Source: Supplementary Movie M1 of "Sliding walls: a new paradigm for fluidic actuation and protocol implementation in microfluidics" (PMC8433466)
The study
The authors build PDMS microfluidic chips with rigid walls that slide in guiding channels, and test them for valving, pumping, dividing chambers and cell culture.

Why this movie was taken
It is the cell migration test. Mature (LPS-treated) mouse bone marrow-derived dendritic cells are embedded in a collagen gel in one half of a chamber divided by a 100 µm thick stainless-steel wall. Medium with the chemokine CCL21 (200 ng/ml) is put in the other half. Cells are filmed for 30 min as a control; the wall is then pulled out and filming continues. Single panel, phase contrast, ×10 objective, no fluorescent marker. The text states one image every 2 min and 240 min in total, but the printed clock runs 00:00 to 05:59 (probably h:min) over 152 frames, so exact timing is unsure. No scale bar; compartments are not labelled.

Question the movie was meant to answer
How do the cells move before and after the wall is removed, and does their movement have any preferred direction?

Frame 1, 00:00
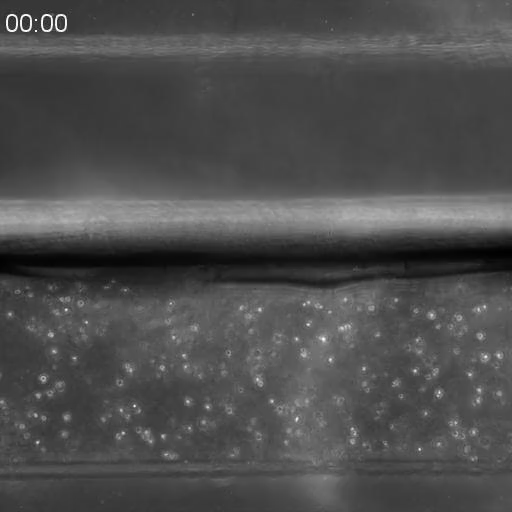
The dendritic cells sit in a three-dimensional collagen gel, sealed by a steel wall from the cell-free half, which should hold the CCL21 medium. LPS maturation is known to raise CCR7, the receptor for CCL21. In the body this pairing draws dendritic cells from inflamed tissue into lymphatic vessels and on to lymph nodes, where they present antigen to T cells. In collagen, such cells typically crawl in an amoeboid way: actin pushes the front forward, myosin II squeezes the rear, and the cell threads through fibre gaps with little need for adhesion. CCR7 can bias that crawling up a CCL21 gradient, and pulling the wall should let one form by diffusion into the gel.

At 00:00 the wall is in place, so this is the control state, and the cells should sense little or no CCL21. They are scattered through the gel, including near the wall, with no obvious accumulation against it. Many are small and round, singly or in loose clusters, some sharp and others blurred because they lie at different depths. An uneven gel edge, probably a small gap or meniscus, borders the wall. One frame cannot reveal motility: round cells may be resting, freshly embedded or dead, so the control period must supply the baseline speed and direction.

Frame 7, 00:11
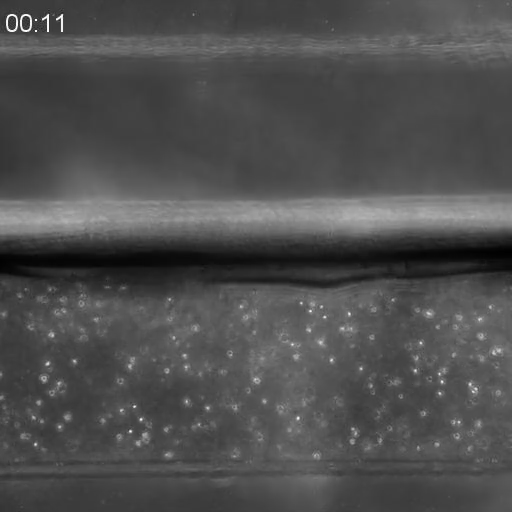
The dendritic cells are already crawling without a deliberately imposed CCL21 gradient, so the control shows basal motility rather than a resting population. Over these 11 clock minutes, some cells shift by roughly one to a few cell diameters while others close by stay put, including a pair deep in the gel and a bright cell near the wall. That mixture argues against gel drift or flow, which would carry neighbours together. Loose groups rearrange: a row of small cells near the gel edge spreads apart, while two cells farther in come together.

The movers show no obvious shared direction and do not collect at the wall, as expected if each cell's actomyosin machinery polarises spontaneously and the fibre gaps steer it. Mature dendritic cells are known to migrate in collagen without added chemokine. Cells that sharpen or fade may be moving in depth. The stationary ones could be pausing, trapped or dead; their round shape alone cannot say, since many moving cells also look round at this magnification.

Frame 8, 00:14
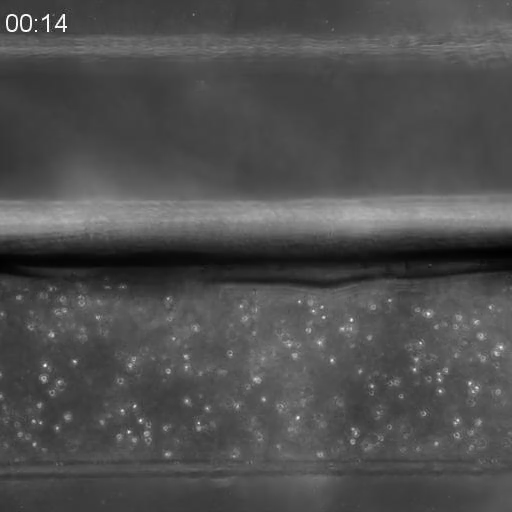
The dendritic cells keep up their basal, undirected crawling, and the wall is still in place. Over these 3 clock minutes the fastest clear movers cover about one cell diameter. One cell near the gel edge moves away from the wall, while another at the far side of the field shifts toward it. A loose pair deep in the gel closes up, and many neighbours stay put, so gel drift remains unlikely.

If a cell is about 10 µm across and the clock reads h:min, the fastest are moving at a few µm per minute, within the range known for dendritic cells in collagen. The mixture probably reflects stop-and-go amoeboid movement: a cell advances when its actin-rich front finds a passable pore, then stalls or repolarises at a tight one.

A small round object now appears in the gap beside the wall. It may be a cell leaving the gel or a floating particle, and alone it is not evidence of attraction to CCL21.

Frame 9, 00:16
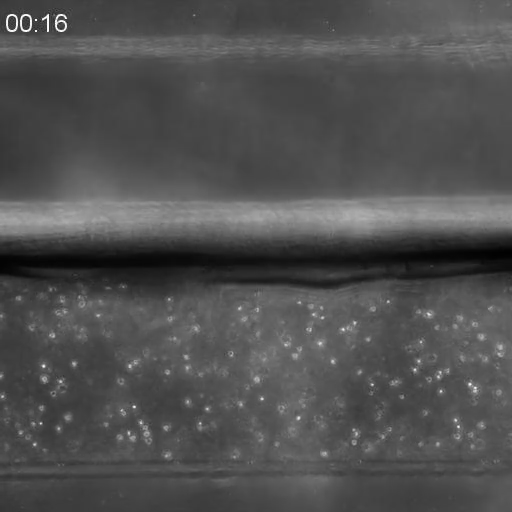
The dendritic cells continue their undirected basal crawling behind the closed wall, and nothing marks a new phase. Over these 2 clock minutes most cells stay within a fraction of a diameter of where they were, while a few take short steps of up to about one diameter. One cell near the far gel border slides parallel to the wall, and in a small group deep in the gel the cells shift apart. Round neighbours hold still, so each cell is probably switching between pausing and advancing on its own, as the fibre gaps allow.

The steps point in different directions, with no visible shift toward the CCL21 side. That fits a wall that still blocks the chemokine, though so short an interval could not reveal a weak bias.

The small object in the gap has hardly moved and looks fainter, which gives no support for a cell migrating out of the gel; a particle or a stalled cell would explain it as well.

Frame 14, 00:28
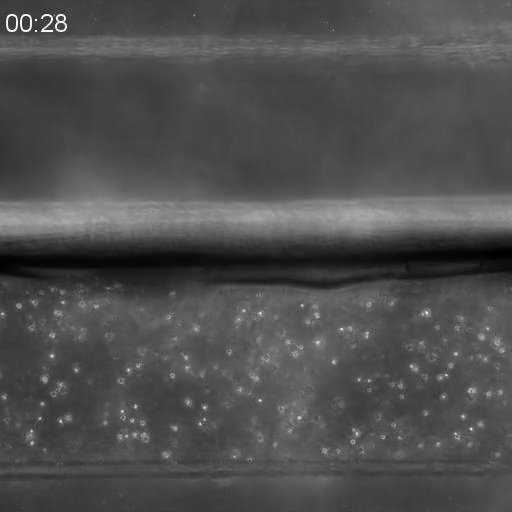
The dendritic cells stay in the control state: they crawl singly, in bursts, with no common direction while the steel wall still stands. The bursts are clearest in one cell midway through the gel. It creeps by under a diameter for roughly ten clock minutes, then advances more than a diameter toward the wall in the last step, while its round neighbour holds still. A pause like this probably ends when the actin front finds a passable pore and myosin contraction brings the rear through.

Deep in the gel, a column of three cells breaks up: one stays and the other two move apart. Another row, nearby, loosens into a spread group, so these contacts look temporary rather than adhesive.

Cells show no build-up at the gel edge, which gives a baseline for judging any CCL21 response. The object in the gap is no longer visible, making a drifting particle more likely than a migrating cell.

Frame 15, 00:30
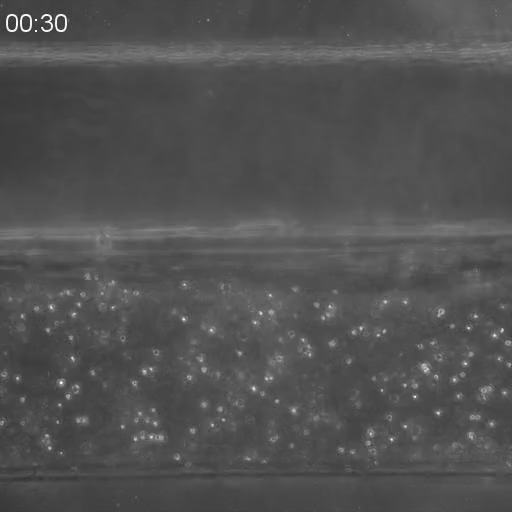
The control period ends here: the steel wall is gone, so the barrier between the dendritic cells and the CCL21 medium is open. Removal close to clock 00:30 matches the stated 30 min control and supports reading the clock as h:min.

Nearly all the cells shift together along the wall direction by two to three diameters, and groups deep in the gel keep their arrangement. The chamber borders are displaced too, so this is mostly the chip being moved, perhaps with slight gel displacement, and not migration. Cells now clearer at the gel edge were probably hidden by the wall's shadow, so they are not evidence of recruitment.

CCL21, a protein of about 12 kDa, should diffuse on the order of 100 µm in two minutes, although pulling the wall may also have stirred it. Only cells nearest the edge could yet be sensing it through CCR7, and no directed response is visible. Later movement should be judged from these new positions.

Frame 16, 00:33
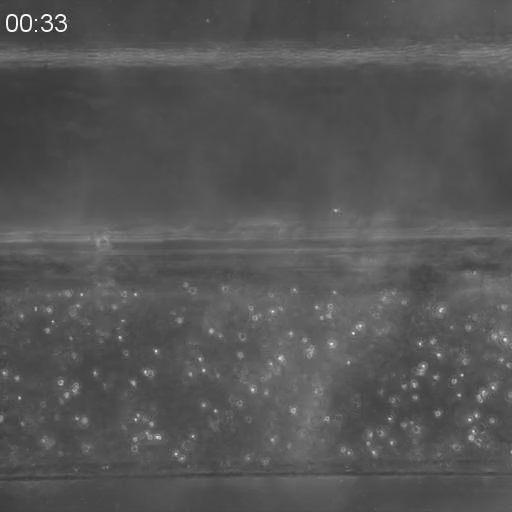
Within the first minutes after the wall is opened, the dendritic cells are still crawling individually and show no visible turn toward CCL21. Many singles and pairs stay in place while others step about a diameter or less in differing directions. Deep in the gel, one adjacent pair reorients and a compact cluster loosens. Because these neighbours no longer shift together, the jump at opening was a single displacement of chip or gel, not continuing flow.

CCL21 could have diffused roughly 200 µm into the gel by now, less if it binds the matrix. Even cells that sense it through CCR7 would need time to repolarise actin toward the source, so the lack of bias is not yet a negative result.

A few cells at the gel edge fade, through depth movement or a focus change. The bright object newly in the cell-free half is probably debris or a dislodged cell, too far out to have crawled there. The haze across the gel is optical, not visible chemokine.

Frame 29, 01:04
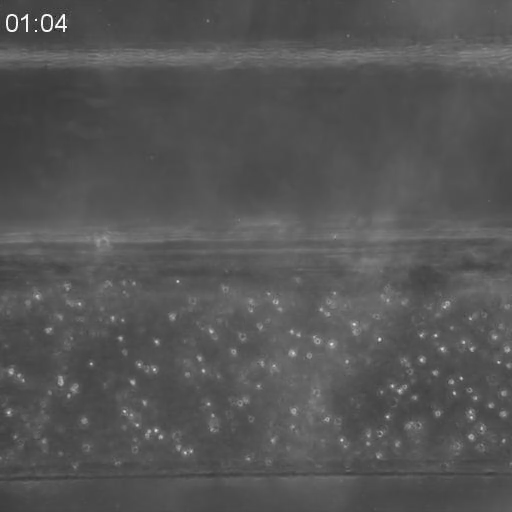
About half an hour after the wall opened, the dendritic cells still crawl as individuals, but their directions have already shifted toward the CCL21 half. Of about 70 cells that end more than a cell width from their starting point, 45 have gone mainly toward the opening, 9 away and 16 along it; behind the closed wall the same count was even. The bias appears near the edge, midway and deep in the gel, while about half the cells barely move and show no common drift. Gel relaxation therefore does not explain it, and CCR7 guidance becomes plausible. No front builds up, and several cells still run sideways or backward.

Deep in the gel, a touching pair stretches apart and separates, and two compact clusters disperse, which again suggests short-lived contacts.

In other collagen chambers, labelled CCL21 entered the deep gel only sparsely in its first 30 min (PMC9234131). The early response of deep cells may mean that pulling the wall stirred some chemokine inward, or that traces are enough; neither can be seen here. Many round cells keep their positions throughout, making trapped or dead cells likelier than brief pauses. The object in the cell-free half vanished early, consistent with drifting debris.

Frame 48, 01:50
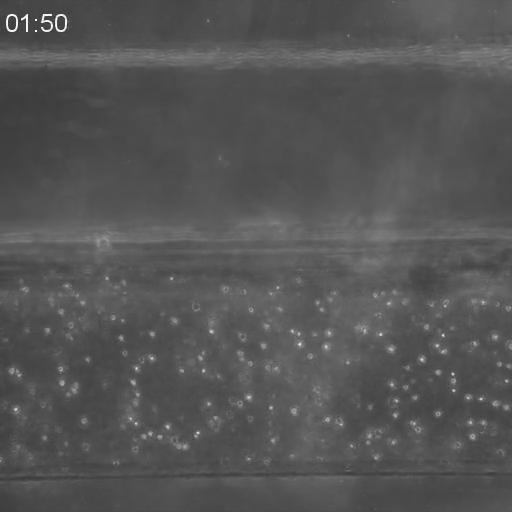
The dendritic cells keep a moderate bias toward CCL21 about 80 min after the opening, while fewer of them travel far. Of 64 cells that move more than a cell width, 35 go toward the opening, 9 away and 20 sideways. The bias is clear near the edge, where no such mover goes backward, and nearly lost in the deepest third, where 8 advance and 5 retreat. That pattern would fit a steep gradient reaching only part of the gel: in collagen, labelled CCL21 falls off over a few hundred µm (PMC9234131), probably because its charged tail binds the matrix. CCL21 itself is not visible here. No cell is seen crossing the gap, and the deep gel is not emptying.

What is new is order among neighbours: deep in the gel the cells come to lie in files, one bordering an almost cell-free patch and taking shape by about 01:28, another running parallel to the opening and appearing only near the end. The cells may be following soft tracks or density boundaries in the collagen, or pores widened by earlier cells; chance is possible. The files run in different directions, arguing for local guidance over a shared chemokine cue.

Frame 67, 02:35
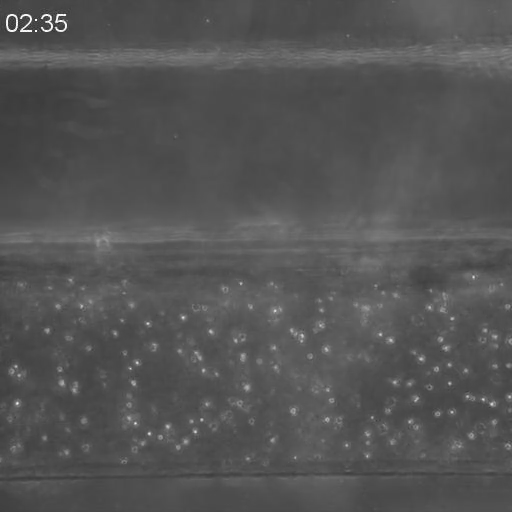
About two hours after the opening, the dendritic cells still crawl individually, but most travellers now head for the CCL21 half across the whole gel. Of 80 cells that move more than a cell width, 61 go toward the opening, only 3 away and 16 sideways. The change strengthens within the interval: from about 02:08 few clear steps point backward, and in the last ten minutes almost none do. Cells near the edge and midway are more often on the move than those in the deepest third, although the deep movers also favour the opening. Stationary neighbours stay put at all depths, so the gel is not sliding, and random runs would not agree so well. CCR7 guidance along a gradient that is now well formed is the likely reason; in other collagen gels, labelled CCL21 gradients became stable in two to three hours (PMC9234131). No compact front forms.

At one stretch of the gel edge, a cell holds nearly still until about 02:11, then advances steadily some two diameters, as if released from a pause.

The file parallel to the opening persists: its end cell stays put while the others bend out of line around 02:04–02:11, then realign. The file beside the cell-free patch thins while several members hold position, so part of that pattern may simply be stalled cells.

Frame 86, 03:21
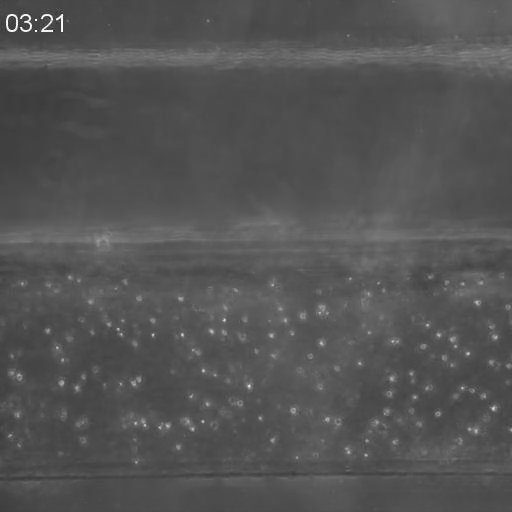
Nearly three hours after the opening, almost every travelling dendritic cell heads for the CCL21 half. Of 103 cells that move more than a cell width, 98 go toward the opening, 5 sideways and none away; this holds along the whole gel edge and from the edge to the deepest third. Roughly half the cells barely move and show no common drift, so neither gel slip nor one shared path can explain it. Chemotaxis through CCR7 is the likely cause.

The response is mainly a change of steering. The movers crawl about as fast as they did behind the closed wall, and a similar share is moving at any moment, but their steps now point the same way and add up to long runs. In other work, mature dendritic cells with inhibited myosin II slow down in collagen yet keep their direction toward CCL21 (PMC6474329), so speed and orientation can be set separately.

Two neighbours near the edge make one of the clearest runs, quickening from about 02:50 to end just inside the edge. Taking the 100 µm wall as scale, the longest runs cover roughly 100 µm at 2–2.5 µm/min. No cell is seen crossing the gap.

The file parallel to the opening disperses by 02:59 and the side of the one along the cell-free patch breaks up, as expected if directed crawling carries cells out of chance alignments.

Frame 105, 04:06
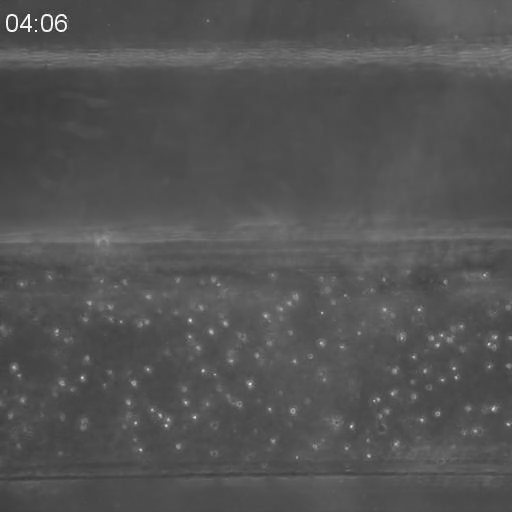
At about three and a half hours after the opening, the dendritic cells keep streaming toward the CCL21 half as individuals. Of 105 cells that move more than a cell width, 93 go toward the opening, 9 sideways and 3 away, and the deepest third contributes as strongly as the edge. Such agreement among separate cells, past neighbours that stay fixed, makes persistent random runs an unlikely explanation and CCR7 guidance the likely one.

A bright group near the gel edge advances some two to three diameters, loosening and fading as it goes, probably through spreading or a depth change. Farther along, one cell creeps a similar distance until about 03:52, then stalls, so the cells still move in bursts while guided.

Near the edge, the loose row thins by 03:42 although no cell appears in the gap. Tracked cells keep arriving there and none turns back over a long distance, so the missing cells have more likely left the focal plane than reversed.

Deeper, the arc breaks up by 03:28 as other cells converge into a loose cluster that keeps rearranging, and the row at the cell-free patch's deep border also loosens by 04:06. Transient encounters explain these patterns better than fixed tracks.

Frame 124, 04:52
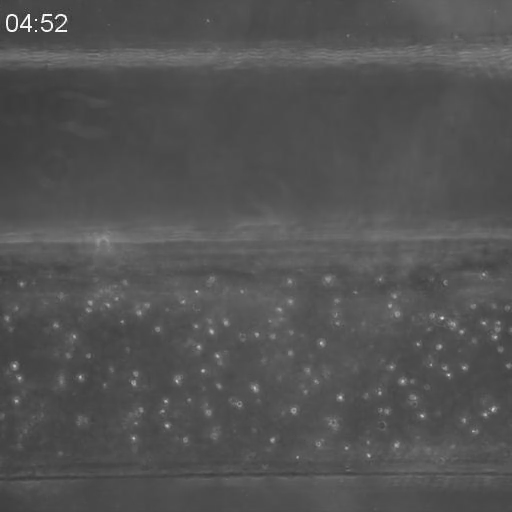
More than four hours after the opening, the dendritic cells still run toward the CCL21 half from all depths of the gel. Of 89 cells that move more than a cell width, 80 go toward the opening, 9 sideways and none clearly away. The longest run starts deep in the gel and covers about 100 µm in some 40 clock minutes, near 2.5 µm/min if the 100 µm wall gives the scale. Midway, one cell slows after about 04:38 and a cell ahead of it stops by 04:21, so guided crawling is still broken by stalls. Several neighbours stay fixed, and gel slip does not explain the runs.

The gradient therefore still seems readable. Free diffusion in so narrow a gel should be flattening it, but labelled CCL21 in other collagen gels kept a steep, stable profile for five hours because it binds matrix (PMC9234131); the same probably happens here.

No compact front forms and no cell is seen crossing the gap. Fewer cells are now in view in the deepest third than just after the opening, consistent with departure, though focus also affects such counts. A loose cluster stretches into an oblique row, probably another transient alignment. A bright cell that appears at the edge by 04:14, then stays put, more likely rose into focus than arrived by crawling.

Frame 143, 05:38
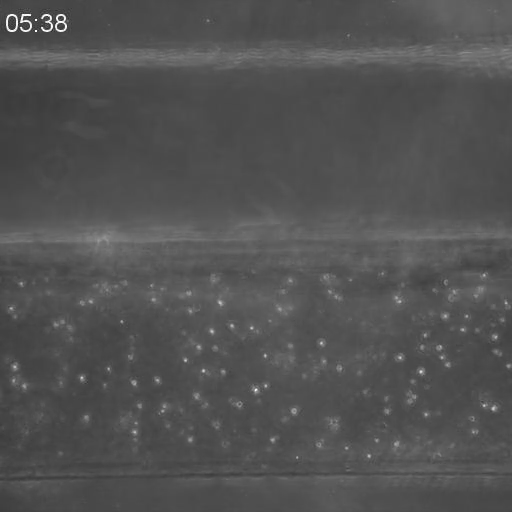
Five hours after opening, the dendritic cells still stream toward the CCL21 half, but the movement is now concentrated in the outer two thirds of the gel. Of 75 cells that move more than a cell width, 64 go toward the opening, 7 sideways and 4 away. Near the edge and midway about half the cells move, and essentially none retreats. In the deepest third only about one cell in five moves, and the few movers are mixed in direction. Probably the responsive cells there have already left and the immotile ones remain; a gradient that falls off before reaching that depth would add to the effect.

A cell nearer the edge runs toward the opening at a nearly constant pace, about 100 µm in 43 clock minutes with the 100 µm wall as scale, while round cells beside its path stay fixed. Others advance at separate sites, and the oblique row dissolves. Some cells first slide sideways for two to three diameters before turning toward the opening, perhaps detouring around tight collagen, and one stalls after about 05:23.

Several arriving cells blur into hazy groups just inside the edge, so they are probably stacking above or below the focal plane. No cell is seen crossing the gap, perhaps because the gel ends there.

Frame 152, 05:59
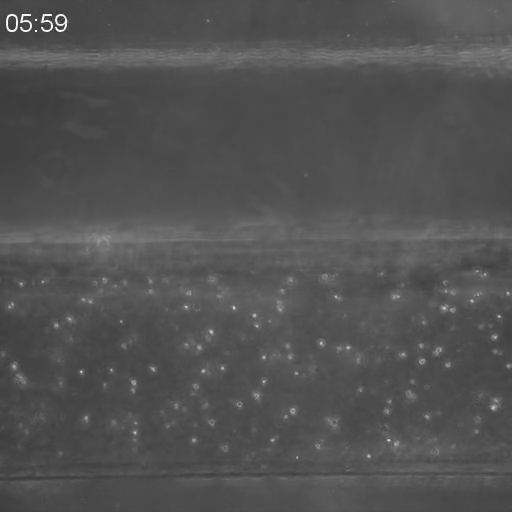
In the last 21 clock minutes, the dendritic cells that move still head for the CCL21 half, one by one. Of about 35 cells that shift by more than a cell width, 28 go mainly toward the opening, the rest sideways, and none clearly away. The clearest runner, midway through the gel, covers nearly 60 µm at almost 3 µm/min, taking the 100 µm wall as scale. Farther along, two cells travel obliquely toward the opening past a round cell that stays fixed; another climbs more slowly, then stalls. The deepest third is nearly still, and one bright cell there backs off about a diameter.

Nearer the edge, one bright spot resolves into two cells as one advances. Overlapping cells parting is likelier than division, since mature dendritic cells rarely divide. The speck in the cell-free half drifts too fast to be a crawling cell.

Across the movie, undirected crawling gives way to strongly directed crawling: a modest bias soon after opening, then near-unanimous runs toward CCL21 from about two hours on. Crawling speed hardly changes, so the wall's removal mainly altered steering. Many cells never move, and no crossing is seen. CCR7 chemotaxis is the best explanation, but without an opened chamber lacking CCL21, another cue from the same side cannot be excluded.

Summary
Mature dendritic cells crawl through collagen probably by amoeboid movement, with actin pushing the front and myosin II helping the rear squeeze through tight gaps. CCL21 sensed through CCR7 can steer this crawling. From 00:00 to 00:28, behind the closed wall, some cells moved in bursts while close neighbours stayed still. Of 64 cells that moved more than a cell width, 21 went toward the wall, 21 away and 22 sideways, so basal motility needed no added CCL21 and had no preferred direction.

At 00:30 the wall was gone and the whole chip shifted, carrying the cells with it. By 01:04 directions had already changed: 45 of 70 moving cells headed for the opening and 9 away. The bias stayed moderate until 01:50, strengthened to 61 against 3 by 02:35, and became nearly unanimous by 03:21, at 98 of 103 with none away. It then held along the whole gel and at every depth until about 04:52. By 05:38 the deepest third had become mostly still, while cells nearer the opening kept advancing. The longest runs covered roughly 100 µm at 2–2.5 µm/min, if the 100 µm wall gives the scale and the clock reads h:min. No crossing of the gap was seen.

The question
The movie answers this. Before removal (00:00–00:28) the cells move individually, in bursts, with no preferred direction. After removal they still move individually and at about the same speed, but with a strong preference for the CCL21 half, present by 01:04 and dominant from about 02:30 to the end. About half the cells barely move in any interval; they show no common drift, which rules out gel slip. Chemotaxis through CCR7 is the best explanation. It is not proven, because no opened chamber lacks CCL21 and receptor use is not tested; removing the wall could also have exposed the gel to another one-sided cue. The disputed timing and absent scale bar leave speeds uncertain. Cell counts also depend on focus.

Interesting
First, the cells change steering rather than pace, and they do so in stages. In other collagen gels, CCL21 binds matrix, takes two to three hours to form a stable gradient and keeps a steep, short-range profile for five hours (PMC9234131), which would explain both the build-up here and its persistence. Confidence is high for the directional change and moderate for the cause. Fluorescent CCL21, CCR7-deficient cells and an opening without chemokine would test it.

Second, some cells never respond: at least a dozen, scattered from edge to depth, hold their places from the opening to 05:59 while neighbours pass. They could be dead, trapped or incompletely matured. I am confident they stay put, but not why. A viability dye, CCR7 staining and collagen of different pore sizes would separate these.

Third, cells keep arriving at the gel edge, yet the number in focus there rises little (about 18 to 23–25 in the outermost zone), while the number in focus across the gel falls by roughly a third. Hazy groups just inside the edge suggest that arrivals leave the focal plane, perhaps because they need fibres for traction and cannot enter the liquid. Confidence is moderate. Three-dimensional imaging, with collagen on both sides, would show whether the interface stops them.

